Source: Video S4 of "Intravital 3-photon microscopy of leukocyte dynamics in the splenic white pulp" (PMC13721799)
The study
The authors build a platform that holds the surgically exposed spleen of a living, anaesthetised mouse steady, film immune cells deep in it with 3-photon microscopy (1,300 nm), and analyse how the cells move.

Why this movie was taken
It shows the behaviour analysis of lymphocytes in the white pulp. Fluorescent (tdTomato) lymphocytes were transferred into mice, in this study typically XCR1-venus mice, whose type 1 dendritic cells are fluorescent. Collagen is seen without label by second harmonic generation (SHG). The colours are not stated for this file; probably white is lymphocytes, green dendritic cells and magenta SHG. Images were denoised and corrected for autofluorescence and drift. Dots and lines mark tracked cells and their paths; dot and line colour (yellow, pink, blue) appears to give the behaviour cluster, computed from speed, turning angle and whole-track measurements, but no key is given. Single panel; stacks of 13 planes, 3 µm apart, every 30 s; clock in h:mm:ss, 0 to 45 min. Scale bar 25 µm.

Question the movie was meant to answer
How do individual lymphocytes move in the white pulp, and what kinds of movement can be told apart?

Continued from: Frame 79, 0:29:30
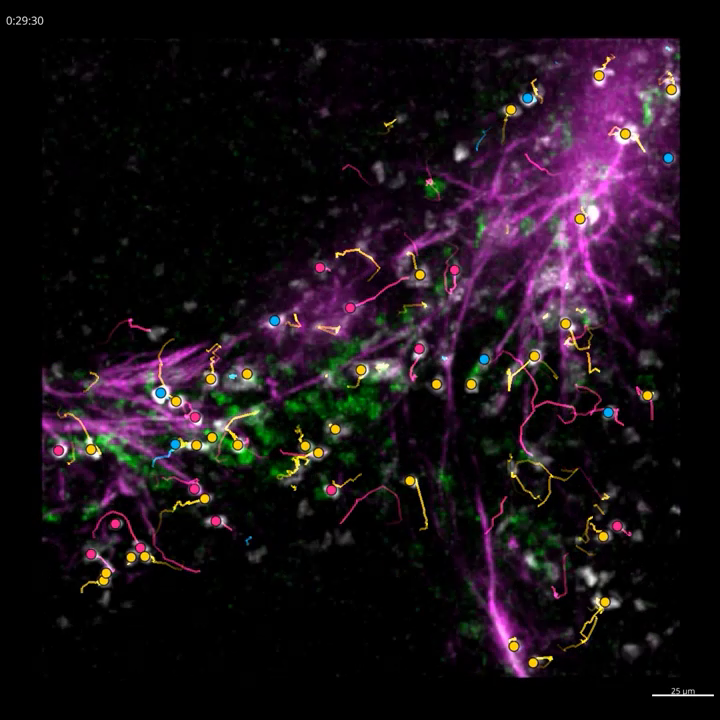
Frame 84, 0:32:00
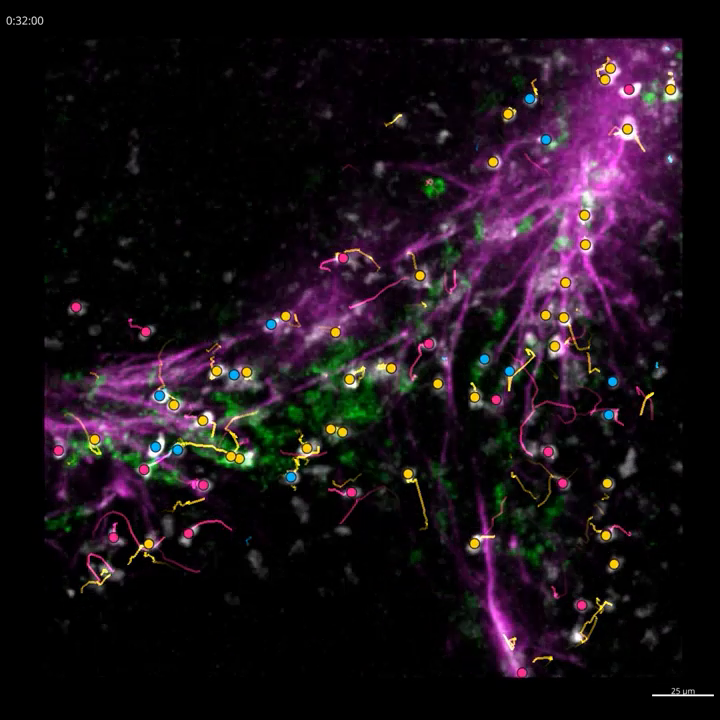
The lymphocytes are again separating in one place and gathering in another. By the right bundle's trunk, the bright new arrival moves down the collagen past its nearly stationary neighbour: two marks resolve by 0:30:30 and draw apart from about 5 to 12 µm in 90 s. One cell thus passes another on the same collagen without stopping, though the two overlapped and could have swapped identity.

In dendritic-cell territory by the left bundle, a lymphocyte runs at about 13 µm/min for 30 s, then slows to about 4-5 µm/min as it nears another, ending 3-4 µm away. Such slowing could mean a shared adhesive or antigen-presenting site, or simply crowding.

Below that bundle, one of the trio leaves toward a lymphocyte approaching from the opposite direction, which slows from about 8 to below 4 µm/min. They close from about 32 to 10 µm before the leaver's mark disappears, so contact is unproven.

Another lymphocyte crosses the long fibre at about 4-5 µm/min rather than following it, reinforcing that guidance is loose.

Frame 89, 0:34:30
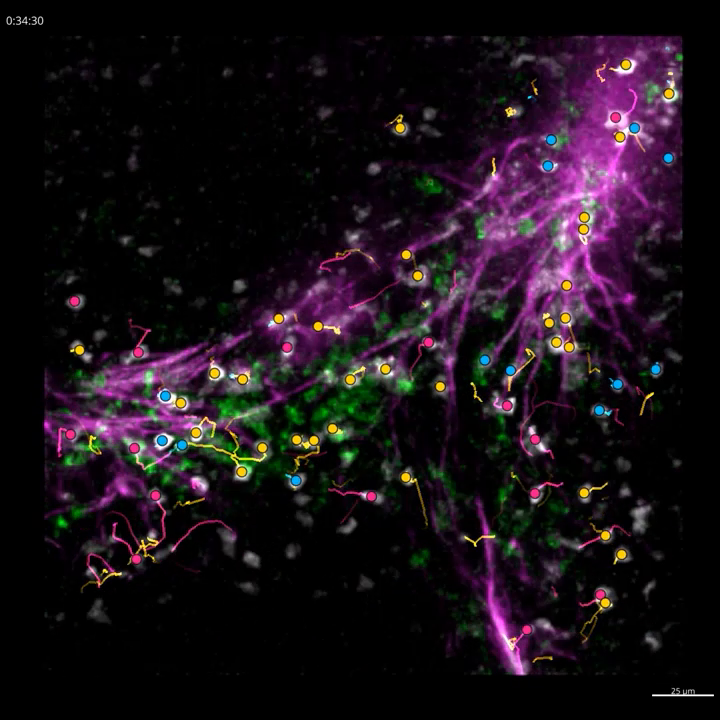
The lymphocytes now show slow, confined behaviour more convincingly. Beside the left bundle, four sessile-class cells keep their marks at every time point and shift only about 2-4 µm in 2.5 minutes, so confinement looks more credible for these cells than the earlier flickering marks suggested.

By the right bundle's trunk, the separating pair closes again from about 12 to 5 µm as the mobile cell turns back along the collagen, so the same stretch carries one cell in both directions. In dendritic-cell territory, two cells 3-4 µm apart drift to about 13 µm, making that slow approach another brief encounter. Below the left bundle, a cell leaves the trio toward collagen at about 5 µm/min.

Short bursts punctuate slow movement: near the right bundle's trunk, a lymphocyte curves toward two others, peaking near 10 µm/min before slowing, perhaps through local adhesion or crowding. Another makes a similar burst below that bundle, toward a dendritic-cell patch; contact is unproven.

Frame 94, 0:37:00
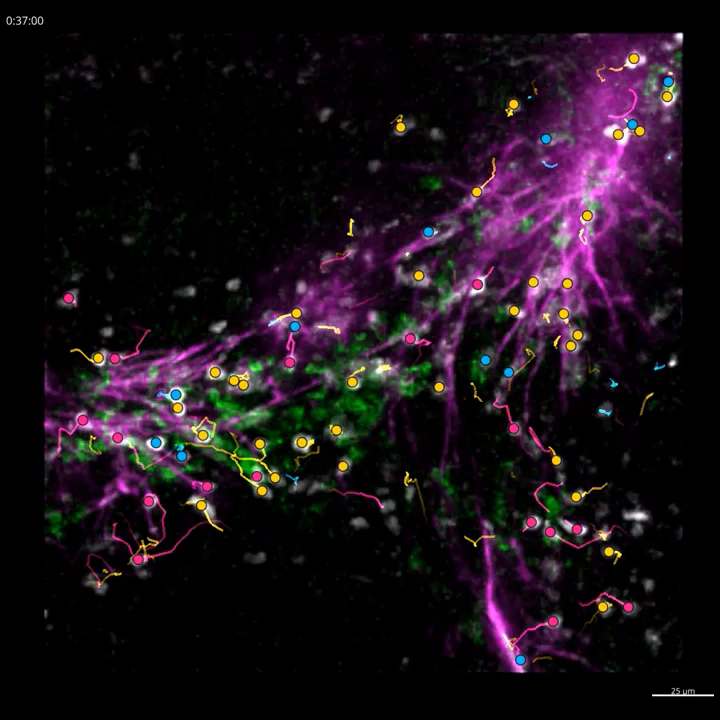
The lymphocytes gather around a small dendritic-cell patch below the right bundle. One runner curves about 9 µm toward it in two minutes and, by 0:36:30, four marked cells lie within roughly 20 µm, two of them shifting only about 3-5 µm in the last 90 s. A local signal or adhesion could hold them, but shared corridors or chance also fit, and one mark is already lost at 0:37:00.

At the upper edge of the left bundle, two lymphocytes approach nearly head-on, closing from about 24 to 14 µm in 30 s, then slow and end about 7 µm apart. Opposite headings argue against one dominant gradient there, while the slowing could reflect adhesion or crowding.

Another lymphocyte steadily leaves the long fibre at 4-5 µm/min. Of the four sessile cells by the left bundle, three stay local but drift 3-5 µm and the fourth loses its mark, so confinement is looser than I suggested.

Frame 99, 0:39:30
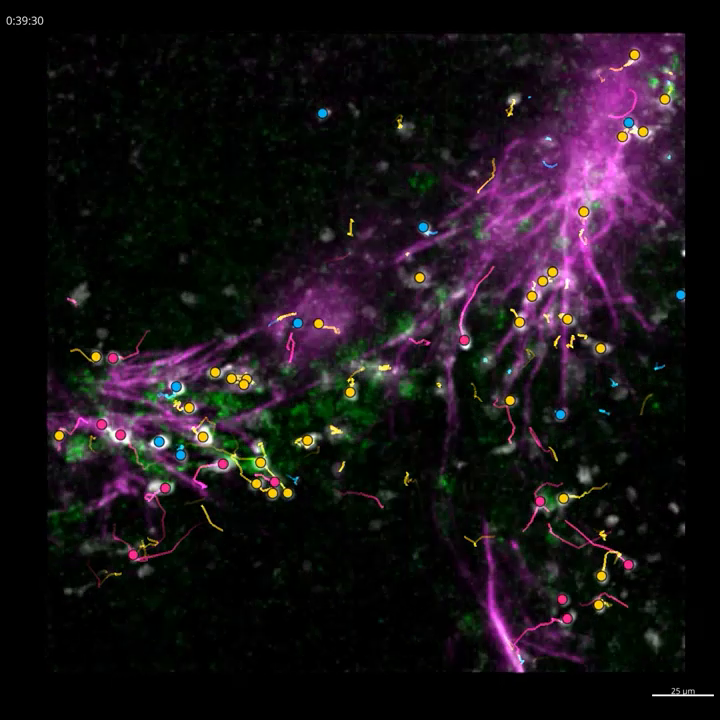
The gathering around the small dendritic-cell patch below the right bundle partly dissolves, as its lymphocytes take different courses. One runs about 25 µm away, starting near 17 µm/min and then slowing to roughly 6-10 µm/min. Another moves about 8 µm onto the patch's edge and nearly stops by 0:38:30, while a third creeps toward the opposite side. This arrest fits the start of antigen scanning, but contact in depth is unproven. A fourth loses its mark, so any retaining signal does not hold every cell.

Between the bundles, a runner follows a descending collagen fibre for about 20-25 µm at 7-13 µm/min, the longest fibre-aligned run since early in the movie, strengthening the case for optional stromal guidance.

Beneath the left bundle, another lymphocyte joins a group beside dendritic cells, bringing five marks within roughly 15 µm; crowding or local adhesion could explain it. Nearby, three sessile cells again shift only up to about 3 µm, supporting confinement despite one missed detection.

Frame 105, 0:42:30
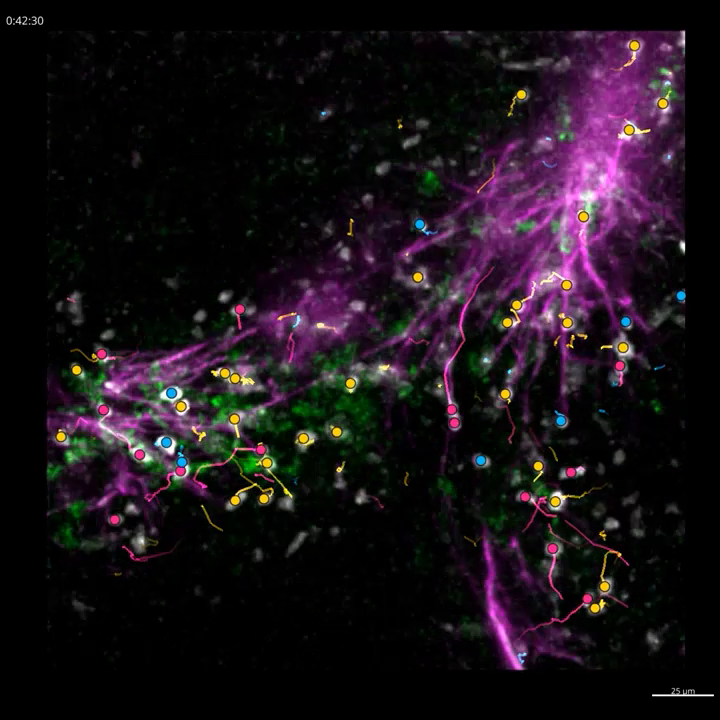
The lymphocytes show guided running and local retention side by side. The runner on the descending collagen fibre continues for about 30 µm, building from roughly 4 to 13-15 µm/min, so its fibre-aligned path now totals about 55 µm. This is the movie's strongest support for stromal guidance, probably along reticular cells on the fibre. A second mark appears about 6 µm away only at the end; it could be a follower or a split detection.

At the small dendritic-cell patch, two lymphocytes hold opposite edges. The one that nearly stopped at 0:38:30 stays within about 5 µm for three minutes, but it loses its mark after 0:41:30, when four marked cells crowd the patch and another crosses its edge at 8-10 µm/min; it may have left, been hidden or swapped identity. The one that crept in from the opposite side shifts only 3-4 µm and is the cell still on the patch at 0:42:30. Both stays would suit scanning, as they would crowding. Another lymphocyte climbs about 20 µm toward the patch, peaking near 13 µm/min and slowing to 5.

Beneath the left bundle, the five-cell group loosens while a runner joins it. Nearby sessile cells again move only about 3 µm, consistent with confinement.

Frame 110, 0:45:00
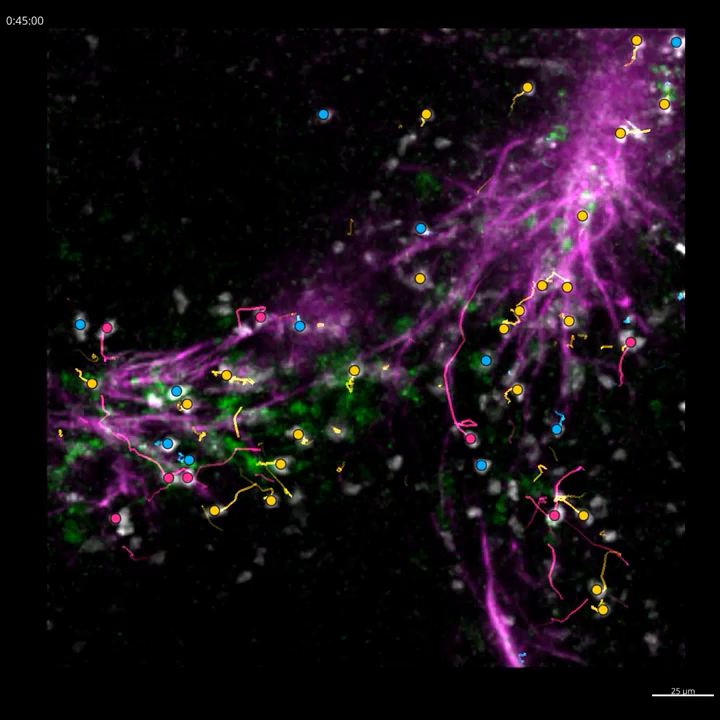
The lymphocytes end as they began, switching between running, pausing and lingering. The fibre-guided runner slows from about 13-15 to roughly 4-9 µm/min and veers off its strand, so guidance is strong but temporary. The second mark beside it persists for two minutes and loops back over 5-7 µm, favouring a separate cell over a split detection.

At the small dendritic-cell patch, the lymphocyte still on its edge drifts about 12 µm away after holding there for roughly four minutes, while another arrives, peaking near 13 µm/min, so occupancy turns over. That fits serial scanning, but contact remains unproven.

Beneath the left bundle, a runner advances at 6-9 µm/min, then nearly stops about 7 µm from another lymphocyte, possibly through adhesion or crowding. Nearby sessile cells again shift no more than about 3 µm and have moved only 5-7 µm since 0:32:00, making confinement the best-supported reading for them. Together, the tracks show recognisable modes, but individual lymphocytes often switch between them within minutes.

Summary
The white pulp works as a crawling and meeting space: lymphocytes move through collagen-associated stroma and repeatedly pass XCR1 dendritic cells. From other work, T cells enter splenic T zones along collagen-associated perivascular tracks coated by chemokine-expressing reticular cells (PMC7237890); neither those cells nor chemokines are visible here. From the first minutes, individual lymphocytes ran at roughly 8-14 µm/min, paused, turned and set off again, with almost no shared heading. Groups formed and dissolved within minutes at the left bundle (0:12:30-0:14:30) and below the right bundle (0:18:30-0:20:00). Collagen did not bound them: lymphocytes crossed it and entered the dark tissue (0:20:00-0:24:00). One fibre-aligned run covered about 55 µm before the cell slowed and left its strand (about 0:37:00-0:45:00). Near dendritic cells, some lymphocytes passed without stopping, while others lingered for about 3-5.5 minutes, consistent with antigen scanning. An adjacent dim pair by the left bundle kept its place through at least the first half of the movie, and three sessile cells stayed local there from 0:32:00 to the end. The overall pattern resembles continuous search with changing partners, around a minority that hardly moves.

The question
The movie answers this partly. Its opening key names three kinds of track: directed, crawling and sessile. Relinked from the marks in projection, typical tracks moved at about 5, 3 and 1.7 µm/min, with net shifts near 18, 7 and 2 µm, so the classes do differ. About 60% of marks were crawling, 30% directed and 10% sessile. The boundaries are soft: about a third of directed steps were below 3 µm/min, as cells switched between running and pausing, and about a third of the crawling tracks followed for ten minutes or more stayed within 5 µm, some on dim patches that may be resident or autofluorescent cells. Sessile marks flickered around 0:20:00, so fragmented tracks contribute. Lymphocyte subsets are unlabelled, so the movie cannot show whether the classes are cell types or passing states, or what causes them.

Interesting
1. Lymphocytes sometimes follow fibres, yet often cross or leave them (0:02:00-0:07:30, 0:37:00-0:45:00). In the long run about 70% of steps lay within 30° of the local fibre, against a third by chance, but directed steps over visible collagen were only weakly aligned overall. Guidance may be optional. Moderate confidence for the long run, low as a rule. Test: label reticular cells and compare track-fibre alignment with randomly rotated tracks, with and without CCR7 or integrin blockade.

2. Lymphocytes reuse routes in opposite directions (0:10:30-0:12:30, 0:16:30, 0:29:30). On the perivascular entry tracks, by contrast, over 80% of T cells moved one way, toward the T zone (PMC7237890). These routes may therefore be internal search paths, perhaps fine strands invisible to SHG, rather than entry tracks. Low to moderate confidence, because overlapping cells may have swapped identity. Test: multicolour sparse labelling, with path reuse measured against simulated tracks.

3. Lymphocytes visit dendritic-cell patches selectively and briefly (isolated patch, 0:22:00-0:27:30; small patch, 0:38:30-0:45:00). Across all directed tracks, speed was the same where dendritic-cell signal was strong or weak, so lingering seems to be the exception rather than a general braking effect. This could be serial antigen scanning, but crowding or depth overlap would look similar. Low confidence. Test: measure three-dimensional contact times and calcium signals for antigen-specific T cells, with and without cognate antigen or type 1 dendritic cells.

